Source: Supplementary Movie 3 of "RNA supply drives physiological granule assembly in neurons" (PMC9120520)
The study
The authors use cultured rat hippocampal and cortical neurons to ask what controls cytoplasmic granules containing the RNA helicase DDX6, a protein linked to translational repression, during neuronal maturation and when synaptic activity is changed.

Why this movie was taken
It belongs to a pilot experiment on whether DDX6 has a role in neuronal function. Hippocampal neurons, 15 days in culture, were transduced with lentivirus carrying a short-hairpin RNA. Left panel: shNTC, the control hairpin. Right panel: shDDX6, a hairpin against DDX6 mRNA, used to lower DDX6. Both express the calcium sensor GCaMP6s (overnight expression), which fluoresces more when calcium rises. The display appears to be inverted greyscale, so darker means more signal. Live spinning-disk imaging, 63x objective, 36.5 °C. The printed clock (minutes:seconds) runs from 00:00 to 05:00; the paper gives frame intervals of about 30 or 0.5 s for its live imaging without saying which applies here. Scale bar 10 µm.

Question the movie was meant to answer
How does the calcium signal behave over time in a control neuron and in a neuron with the DDX6 hairpin, and does it differ between them?

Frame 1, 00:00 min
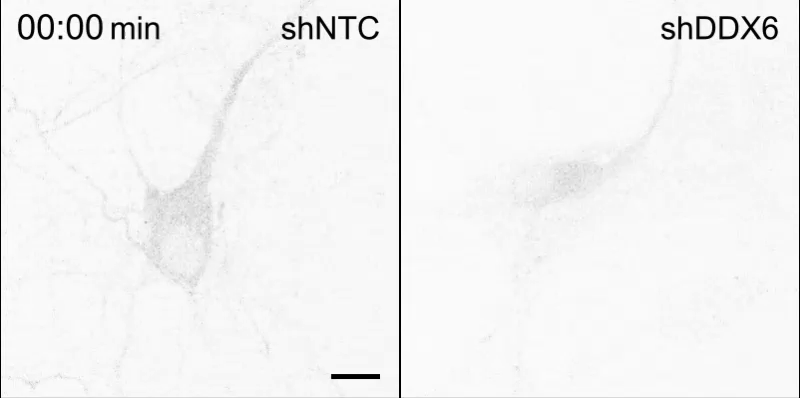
Both neurons sit near resting calcium at the start, with GCaMP6s only faintly fluorescent in the soma and main process. These are hippocampal neurons in a culture old enough to have formed synapses. In such networks, glutamate release depolarises the neuron, and calcium enters through NMDA receptors and voltage-gated channels, especially during spike bursts. Pumps, exchangers and internal stores then clear it. GCaMP6s couples calmodulin to a fluorescent protein, so calcium binding brightens it; its slow decay blends closely spaced spikes into one transient lasting seconds.

The control neuron has a broad soma that tapers into a thick, probably apical, dendrite, with thinner neurites nearby that may belong to other cells. Its sensor fills the cytoplasm and is weaker over a rounded area that is probably the nucleus, from which GCaMP6s is usually excluded. The shDDX6 neuron shows a fainter, elongated soma and one clear curved process. That fainter baseline could reflect less sensor, a different focal plane or lower resting calcium, so only changes relative to each cell's own baseline will be informative.

DDX6 helps repress and store mRNAs, so losing it could indirectly alter channels, receptors or network drive. The test is whether spontaneous transients differ, though with one cell per condition and no knockdown visible here.

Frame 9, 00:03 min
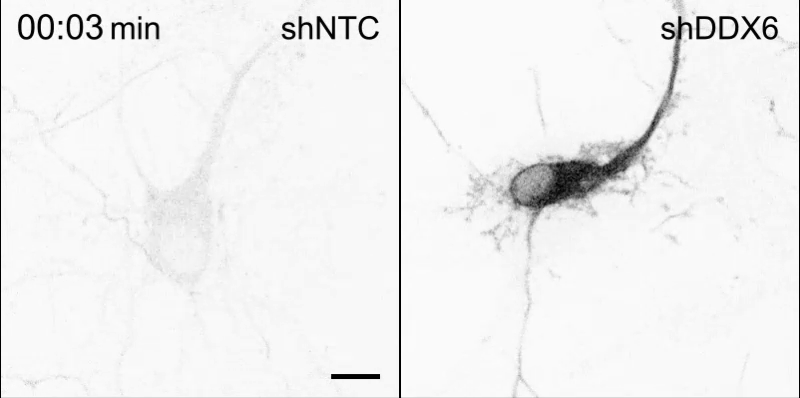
The shDDX6 neuron fires a large calcium transient, going from near-invisible to intense GCaMP6s fluorescence within three seconds. Soma, main dendrite and the thin process opposite it all brighten by the first second, which fits a burst of action potentials opening voltage-gated channels cell-wide, probably driven by synaptic input, rather than a local store release. Fine neurites around the soma are already conspicuous then, while the soma and thick dendrite keep climbing; thin processes, with more membrane per volume, generally load faster. The nucleus now stands out, less fluorescent than the surrounding cytoplasm, as expected for a mostly excluded sensor.

This neuron evidently holds ample sensor, so its faint start mainly reflected low calcium. The control neuron instead dims slightly in soma and dendrite, perhaps the tail of an earlier transient, so my "resting" label may have been wrong for it. One unsynchronised event does not yet show a DDX6 effect.

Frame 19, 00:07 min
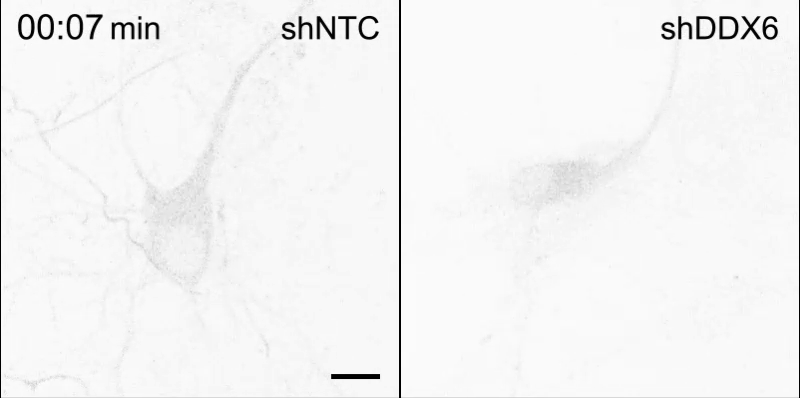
The shDDX6 neuron clears its calcium load within about three to four seconds, so the burst has ended and its pumps, exchangers and internal stores are now outpacing entry. The fine neurites fade first, the thick dendrite is nearly back to baseline by 00:05, and the soma is last, close to its faint starting level by 00:06 to 00:07. That order fits geometry: thin processes have more pump-bearing membrane per volume, while the soma has a larger volume to empty. At 00:05 the nucleus differs less from the cytoplasm than at the peak. It has no plasma membrane of its own, so its calcium probably leaves by way of the cytoplasm and trails slightly, although in hippocampal neurons the nuclear envelope itself adds no measurable delay (PMC1950097).

This quick, complete recovery argues against calcium overload or a dying cell, and supports a brief spike burst.

The control neuron fires no transient. Its soma lost about a quarter of its faint signal in the first two seconds and has since regained only part of it, so the tail of an event before the recording fits at least as well as baseline drift.

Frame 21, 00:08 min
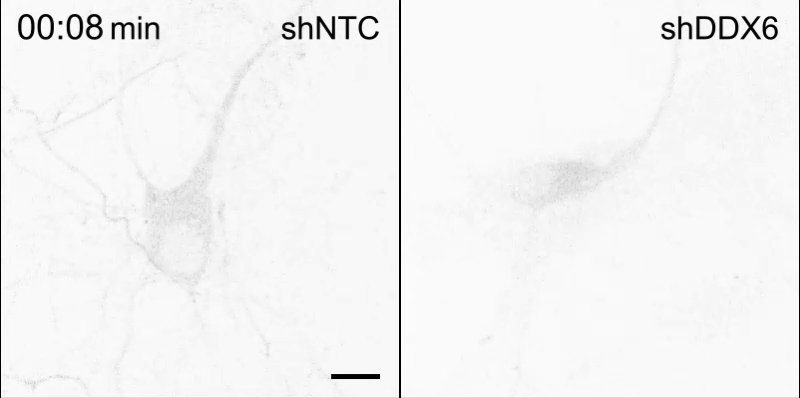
Neither neuron fires over this second, and both sit in the quiet interval between bursts. In the shDDX6 neuron, the soma and curved dendrite hold the same faint GCaMP6s signal as a second ago, so the cell has levelled off after its transient, with calcium extrusion probably now balancing resting entry. There is no afterdischarge or second rise, which fits a single burst that ended cleanly.

The control neuron also stays at its baseline. The small differences in its soma, dendrite and the thin neurites crossing nearby are no larger than the frame-to-frame flicker, so they should not be read as local dendritic or axonal calcium events. Its silence says little yet: spontaneous bursts in hippocampal cultures are often separated by many seconds, so eight seconds is too short to compare event rates between the two cells.

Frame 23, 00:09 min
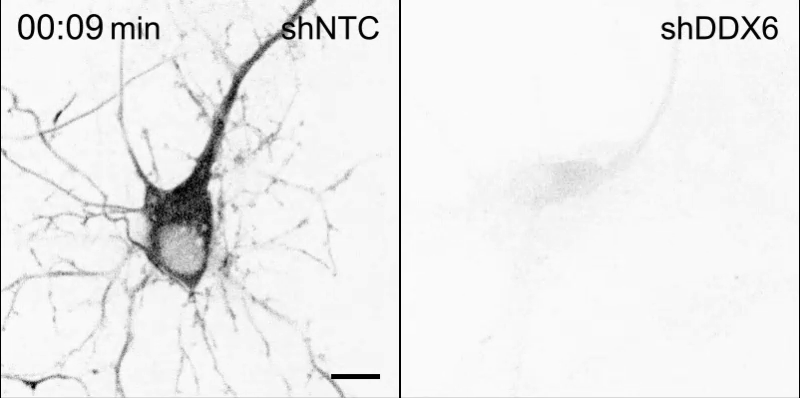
The control neuron now fires its own large calcium transient: within one second GCaMP6s goes from barely above background to intense in the soma, the thick dendrite and many fine branches. Such a fast, cell-wide rise fits a burst of action potentials opening voltage-gated channels, with NMDA receptors probably adding calcium in the dendrites. Branches that were invisible at rest, some bearing small spine-like protrusions, light up together. Some thin neurites join the soma, so they are this cell's dendrites, while detached bright segments may be neighbours' processes active in the same network burst. The nucleus also brightens but much less than the cytoplasm, through some nuclear sensor or blur from cytoplasm above and below.

The shDDX6 neuron stays quiet, perhaps slightly dimmer. Both cells can therefore generate strong whole-cell transients, so the early contrast between an active knockdown cell and a silent control was only timing; frequency and decay remain to be compared.

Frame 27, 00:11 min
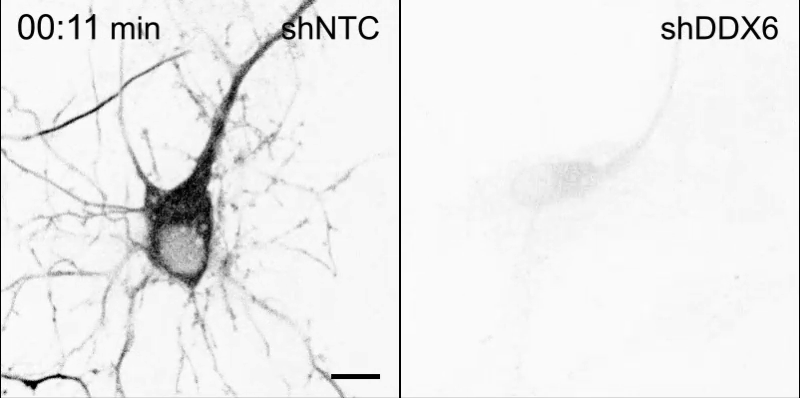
The control neuron is holding its calcium load throughout: GCaMP6s stays intense in the soma and thick dendrite and, just as firmly, in the fine branches on every side of the cell. Thin dendrites have a large membrane area for their volume, and in the shDDX6 neuron they faded ahead of the soma once its burst ended. Their staying bright here therefore suggests that spikes and synaptic input are still admitting calcium, more than that the soma is merely slow to empty or its sensor saturated.

The processes that do change are probably other cells'. A long neurite crossing near the soma without visibly joining it is faint at 00:09, brightens strongly by 00:10 and is brighter still by 00:11, just as the short detached segment beside it and a winding neurite that runs along the soma both fade. A process at the lower edge of the field also intensifies. These staggered changes support the idea that neighbouring axons or dendrites are active in a shared network burst, each with its own timing, although their parent cells are out of view.

The shDDX6 neuron remains at its faint baseline, with no second transient.

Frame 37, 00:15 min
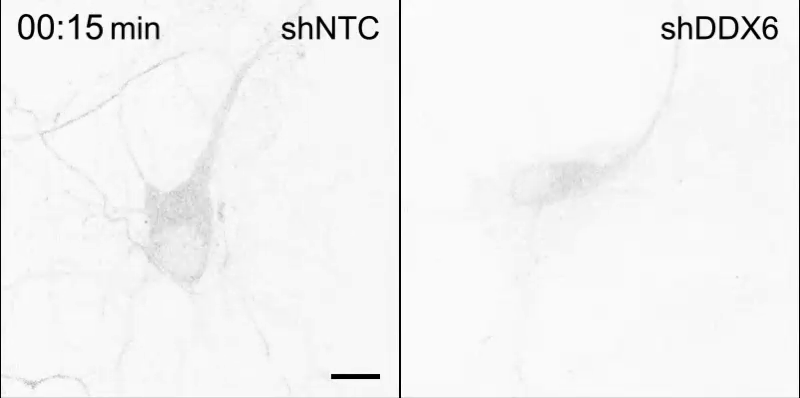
The control neuron's burst has two parts: calcium begins to fall, is driven up again, and only then clears. GCaMP6s in the soma, thick dendrite and fine branches drops at 00:12, the soma losing over a third of its signal, then rebounds within a second at 00:13. A second spike volley, probably triggered by renewed network input, is the simplest cause, since every part of the cell rises together and decay was already under way. The signal then collapses to near baseline by 00:15. Most fine branches have nearly vanished by 00:14 while the soma is still emptying, the same order as in the shDDX6 cell's decay, and the nucleus loses a little contrast with the cytoplasm. So the long duration reflects repeated calcium entry, and once entry stops, pumps, exchangers and stores quickly win.

The neighbouring processes share the dip, but not equally the rebound: the short detached segment and the winding neurite flare again, while the long crossing neurite recovers only a little. This again suggests connected cells with their own timing.

The shDDX6 neuron stays quiet. Each cell has now completed one event lasting several seconds, so neither shows an obvious clearance defect.

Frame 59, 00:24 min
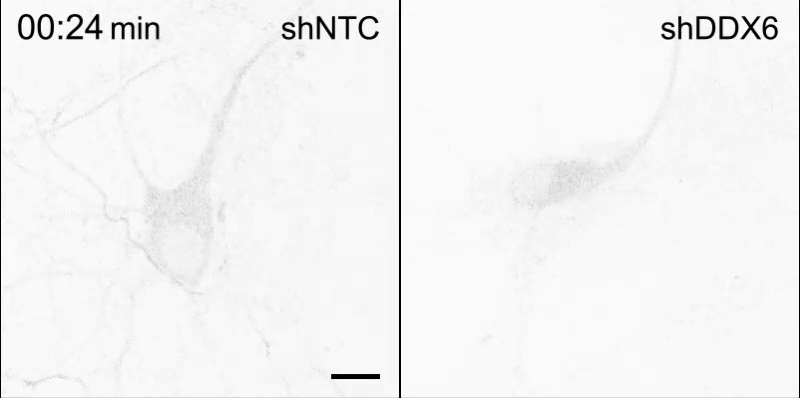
The shDDX6 neuron fires a second whole-cell burst, then clears it. GCaMP6s is still at baseline at 00:16, intense in the soma, curved dendrite, opposite process and fine neurites at 00:18, and near baseline again by 00:22. The recruitment and recovery repeat the first event: by 00:20 the fine neurites have almost vanished, while the soma still holds calcium and the nucleus, though still paler, differs less from the cytoplasm than at the peak. This repeatability supports recurrent spike bursts, probably driven by synaptic input from the network, with intact clearance.

The control neuron finishes emptying its soma by 00:16 and fires no further transient. Its resting signal is a little lower than just before its burst, which could be a small undershoot or baseline drift.

The shDDX6 neuron has now fired twice, about 15 to 16 seconds apart, against one burst in the control. Both of its events are single peaks lasting about two and a half seconds at half height, whereas the control's re-ignited event lasted about five, perhaps because only the control fired a second volley. So few events in two cells cannot establish a DDX6 effect.

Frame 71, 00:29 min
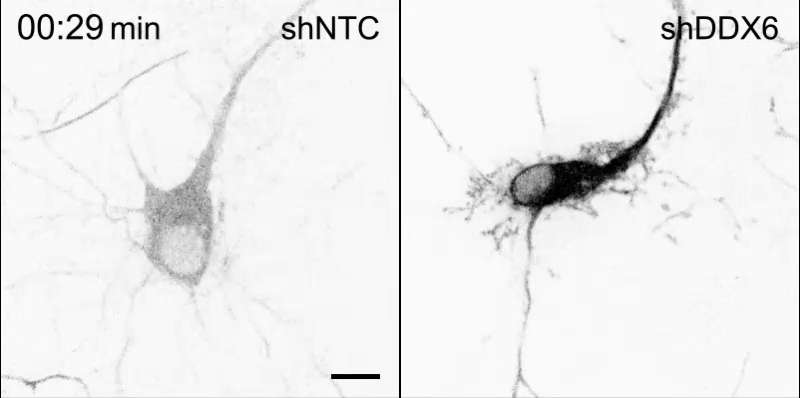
The control neuron fires its second whole-cell burst, about 16 seconds after its first, and is already recovering when the shDDX6 neuron fires its third. In the control cell, GCaMP6s is intermediate in soma and dendrites at 00:25, peaks around 00:27 and falls steeply during 00:29, with fine branches again fading ahead of the soma. The stepwise climb suggests calcium accumulating over successive spikes. This event is a single peak and shorter than the first, so the duration difference I noted between the cells weakens: burst length varies within one neuron.

A winding neurite along the control soma and the short detached segment are already strong at 00:26, while the long crossing neurite joins only at 00:27. That segment-first order repeats the first burst, suggesting a recurring recruitment sequence among connected cells.

The shDDX6 neuron jumps from baseline to intense throughout within 00:29, roughly 12 seconds after its second event. Both cells burst recurrently at broadly similar intervals so far; their relative timing means little if, as is likely, they were recorded separately.

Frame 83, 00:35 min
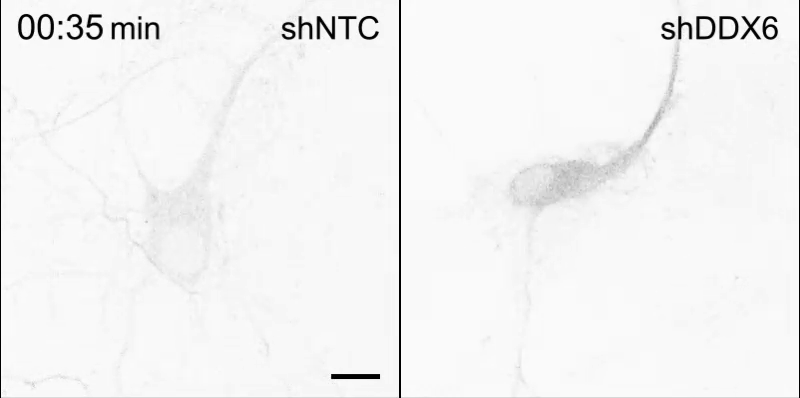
The shDDX6 neuron completes its third burst, clears it, and then shows a small partial calcium rise. GCaMP6s stays intense through 00:31, declining only slightly, then collapses within the next second and is near baseline by 00:33 to 00:34. The burst lasts about two and a half seconds at half height, the same as this cell's first two, and has no second peak, so it looks stereotyped beside the control's re-ignited first burst. At 00:32 the nucleus is still paler than the cytoplasm but less so than at the peak, again trailing it in recovery.

At 00:35 the curved dendrite brightens to about a fifth of its burst level and the soma and opposite process to about a tenth. This could reflect dendritic synaptic input, or a few spikes loading the narrower dendrite faster than the soma. It is too small to count as another burst, so it does not show that this cell's intervals are shortening; it does show that the neuron can respond in a graded way.

The control neuron finishes clearing by about 00:31 and stays quiet. The winding neurite remains visible beside its emptied soma, which would fit a separate parent cell.

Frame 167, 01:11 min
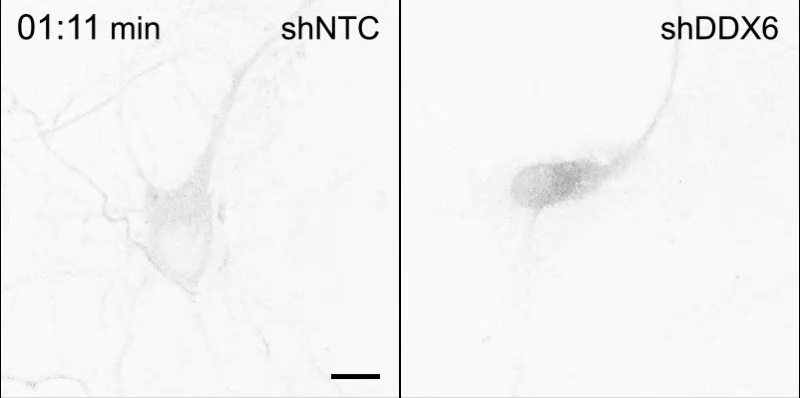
Both neurons keep bursting and recovering, and the shDDX6 neuron now does so about twice as often. It fires four whole-cell bursts in this stretch, near 00:42, 00:53, 00:59 and 01:08, six to eleven seconds apart, clearing nearly all its calcium between most of them. The control fires two, rising at 00:44 and 00:58, with a partial rise before the second: soma, main dendrite and fine branches climb to about a quarter of burst level by 00:56, ease at 00:57, then fire fully. That early signal probably reflects a few spikes, so the control's responses are graded too, not simply all-or-none.

The short detached segment and winding neurite brighten with the control's partial rise, but the long crossing neurite lights up only with the full burst. That keeps the recruitment order of the earlier bursts, and suggests that the crossing neurite's cell joins only when network drive is strong.

Both cells shed most of their 00:59 load within about two seconds and are near baseline by 01:03, again showing no clearance defect. The control stays quiet to 01:11 while the shDDX6 cell fires and empties once more. The shared 00:59 burst is probably coincidence, and two cells cannot attribute the difference in rate to DDX6 loss.

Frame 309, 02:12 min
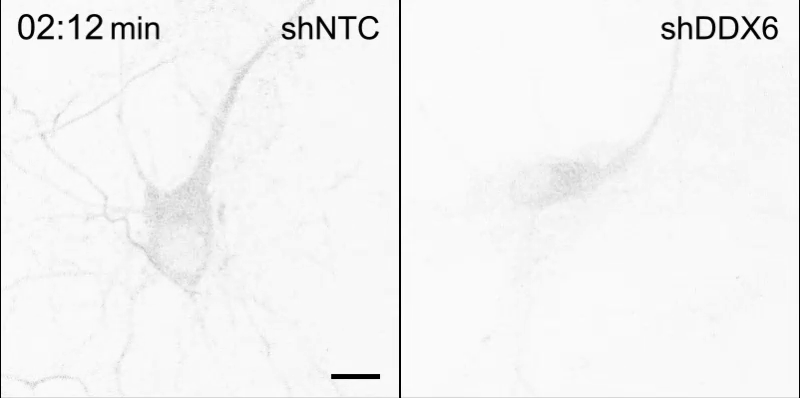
The shDDX6 neuron fires six whole-cell bursts, near 01:21, 01:33, 01:44, 01:53, 02:00 and 02:03, its spacing shrinking until the last two come only about four seconds apart; then it falls quiet. Before this pair, at 01:58, the curved dendrite and opposite process rise modestly, probably the first few spikes. Bursts that follow short pauses are weaker: the soma peaks highest at 01:21, after the longest of these pauses, and lowest at 02:03, after the shortest. Transmitter stores or spike-generating channels may therefore need about ten seconds to recover. Clearance keeps pace, since GCaMP6s falls most of the way by 02:02 and again by 02:06, with the soma fully settled by 02:10 to 02:12.

The control neuron fires three full bursts, near 01:15, 01:32 and 01:50, about 17 seconds apart, with the crossing neurite again joining after the soma. At 02:04 it shows only a partial rise, roughly a tenth of burst level, in soma, dendrite and fine branches, probably a few spikes that failed to recruit the whole network. Its slight rise at 02:12 may be the start of another response.

Over this minute the shDDX6 cell bursts twice as often as the control, though one cell of each kind cannot say why.

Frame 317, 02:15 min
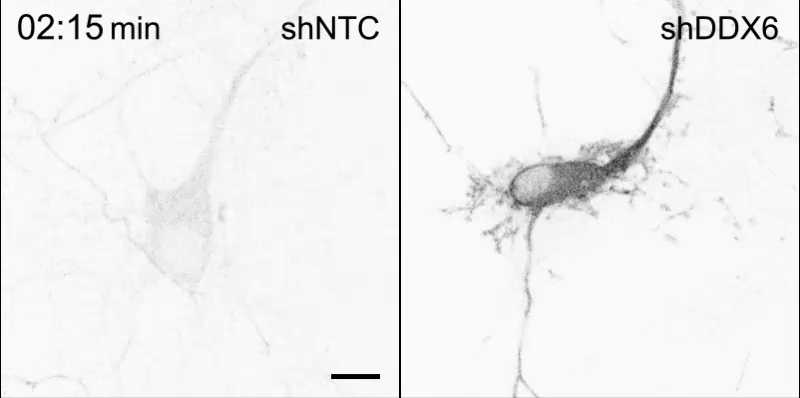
The control neuron fires a whole-cell burst just before the shDDX6 neuron begins its next. The slight rise at 02:12 does look like the control's onset: by 02:13 GCaMP6s is intense in soma, thick dendrite and fine branches, and it is still intense at 02:14. By 02:15 every structure is at baseline at once, including neighbours' processes that normally fade on their own schedules and a soma that in other bursts takes a second or two to empty. That is too abrupt and too uniform for calcium clearance, so the control recording probably has a break here, and this burst's duration and recovery cannot be read. Its previous full burst was about 23 seconds earlier, the longest pause so far, with only the partial rise at 02:04 in between.

The short detached segment and long crossing neurite are both bright at 02:13. Neither clearly leads, perhaps because recruitment was faster than the sampling.

The shDDX6 neuron is still silent at 02:14, then bright throughout by 02:15, with a paler nucleus as in its earlier bursts. This comes about twelve seconds after its last burst, a normal pause for this cell. The control's long pause leaves the shDDX6 cell the busier of the two.

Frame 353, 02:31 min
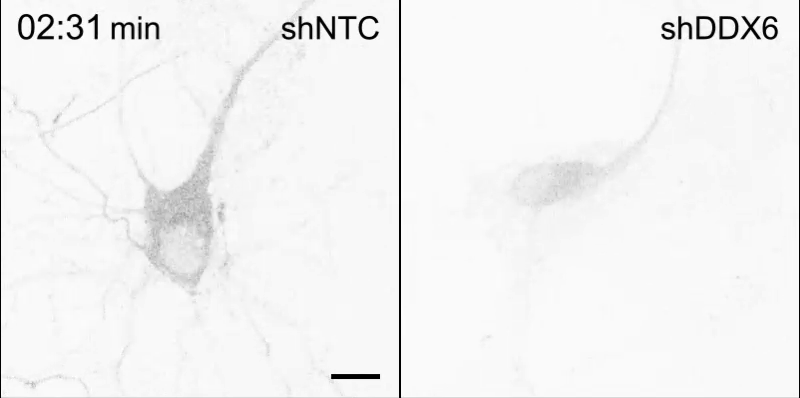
Both neurons complete another burst at nearly the same spacing, about 11 to 13 seconds after their previous ones. The shDDX6 neuron clears its 02:15 load in the familiar order: its fine neurites have largely faded by 02:18 while the soma still holds calcium, and it rests from about 02:20 until it fires again at 02:26. It is already losing its signal at 02:28 and is near baseline by 02:31.

The control neuron begins to rise at 02:24, is intense across soma, dendrites and fine branches by 02:26, and sheds most of this by 02:29. It then fires a second, weaker volley at 02:30, which lifts soma, dendrites and fine branches to about half of burst level before they fall again. The signal still visible at 02:31 is the end of that volley, not slow extrusion. As in its first burst, this neuron can re-ignite before the network settles, something the shDDX6 cell's single-peaked bursts have not shown.

The short detached segment and winding neurite are strong at 02:24, while the control soma is still climbing; the long crossing neurite is strongest at 02:26 to 02:27. The earlier recruitment order therefore recurs. The equal spacing here is short-lived evidence, since the control's interval spans the possible break at 02:15.

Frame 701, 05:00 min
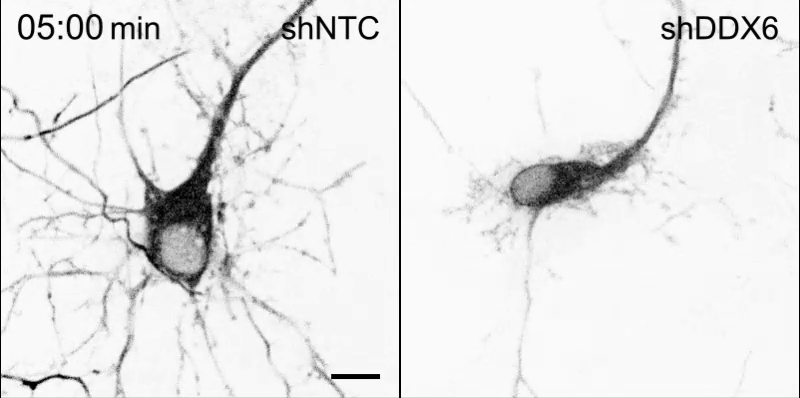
Both neurons burst steadily through the rest of the recording and end by firing together. From 02:31 on, the control fires ten whole-cell bursts, about 15 seconds apart, and the shDDX6 neuron fifteen, about ten seconds apart. The control also shows partial rises (03:39, 03:47, 04:48), a double-peaked burst at 02:40, and a burst at 03:57 whose signal lingers at about a quarter of its peak until 04:06. Fine branches stay faintly lit then, so the lingering probably reflects continued low-rate spiking. The shDDX6 bursts stay single and brief.

At 04:57 both cells are at baseline; by 04:58 each is partly loaded, its fine neurites conspicuous while the soma keeps filling, and by 04:59 to 05:00 each is intense. Strong responses after five minutes argue against calcium overload. The shDDX6 peaks are only about a tenth lower than in the first minute, with an unchanged resting level, so rundown is slight. The detached segment is active by 04:58, the winding neurite by 04:59, and the crossing neurite last.

The joint bursts recur about every 31 seconds (02:54, 03:25, 03:56, 04:27, 04:58), as expected from two independent rhythms near 10 and 15 seconds, so coincidence still explains them. Overall, this shDDX6 neuron clears calcium normally but bursts about one and a half times as often as this control, which one cell each cannot tie to DDX6.

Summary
Both hippocampal neurons alternate between low resting calcium and whole-cell transients. Each is probably a burst of spikes, driven by synaptic input, that opens voltage-gated channels. GCaMP6s brightens within one to two seconds in soma, dendrites and fine neurites; thin processes fade before the soma, and the nucleus stays weaker and trails slightly. Once entry stops, pumps, exchangers and stores restore baseline within about two to four seconds, partly limited by the slow sensor.

The control neuron fires 19 full bursts in five minutes, on average every 16 seconds (00:09, 00:25, 00:44, 00:58 and on to 04:58). The shDDX6 neuron fires 30, on average every 10 seconds, from 00:02 to 04:58. The control's bursts are longer (median about 3.2 against 2.5 seconds at half height) and less stereotyped: some re-ignite (00:13, 02:30, 02:44), one lingers (03:57 to 04:06), and partial rises occur between bursts (00:56, 02:04). The shDDX6 cell shows one clear partial rise, at 00:35. In the control panel everything drops to baseline at once between 02:14 and 02:15, which looks like a break in the recording, so that decay should not be read as clearance.

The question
For this pair of cells the movie answers it: both show recurrent, rapidly reversible calcium transients, and the shDDX6 neuron bursts about one and a half times as often, in shorter and more uniform events. The difference holds through most of the movie, with six or seven bursts a minute against three or four, and does not depend on the suspected break. Recovery after a burst is similar, so nothing suggests a clearance defect, silencing or overload. Whether lowering DDX6 causes the faster rhythm cannot be told: there is one cell per condition, bursting is partly set by the surrounding network, and neither knockdown nor spikes are visible. Brightness cannot be compared between panels, since sensor level and display scaling may differ.

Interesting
First, in the shDDX6 neuron burst size tracks the preceding pause (rank correlation about 0.8 over 29 intervals): the 02:00 and 02:03 peaks, after the shortest pauses, are the smallest. In cortical cultures the preceding interval likewise best predicted the length of a network burst, attributed to depression and recovery (PMC3240185). Synaptic depression or after-hyperpolarisation could do this here. The control shows no such trend, perhaps because its pauses are long enough for full recovery. Fairly sure of the pattern, unsure of the cause; test by paired stimulation during patch recording in many cells.

Second, the long crossing neurite beside the control joins every full burst, reaching half its peak about half a second to two seconds after the soma in all but the 02:13 burst, and never clearly before the short detached segment. It stays dark in partial rises such as 00:56. The winding neurite usually brightens with the soma, and its faint visibility at rest does not predict a burst. This suggests a repeated recruitment order among connected cells. Moderately confident; test with faster, wider imaging and paired recording.

Third, at peak the control reveals many long branches, some with spine-like protrusions, whereas the shDDX6 cell shows short neurites around its soma and few long ones. This could mean a reduced arbor or a different cell type, which might itself explain the rhythm, but focal plane or sensor level could also account for it. Low confidence; test with a calcium-independent cell fill, z-stacks, many cells and hairpin-resistant DDX6 rescue.

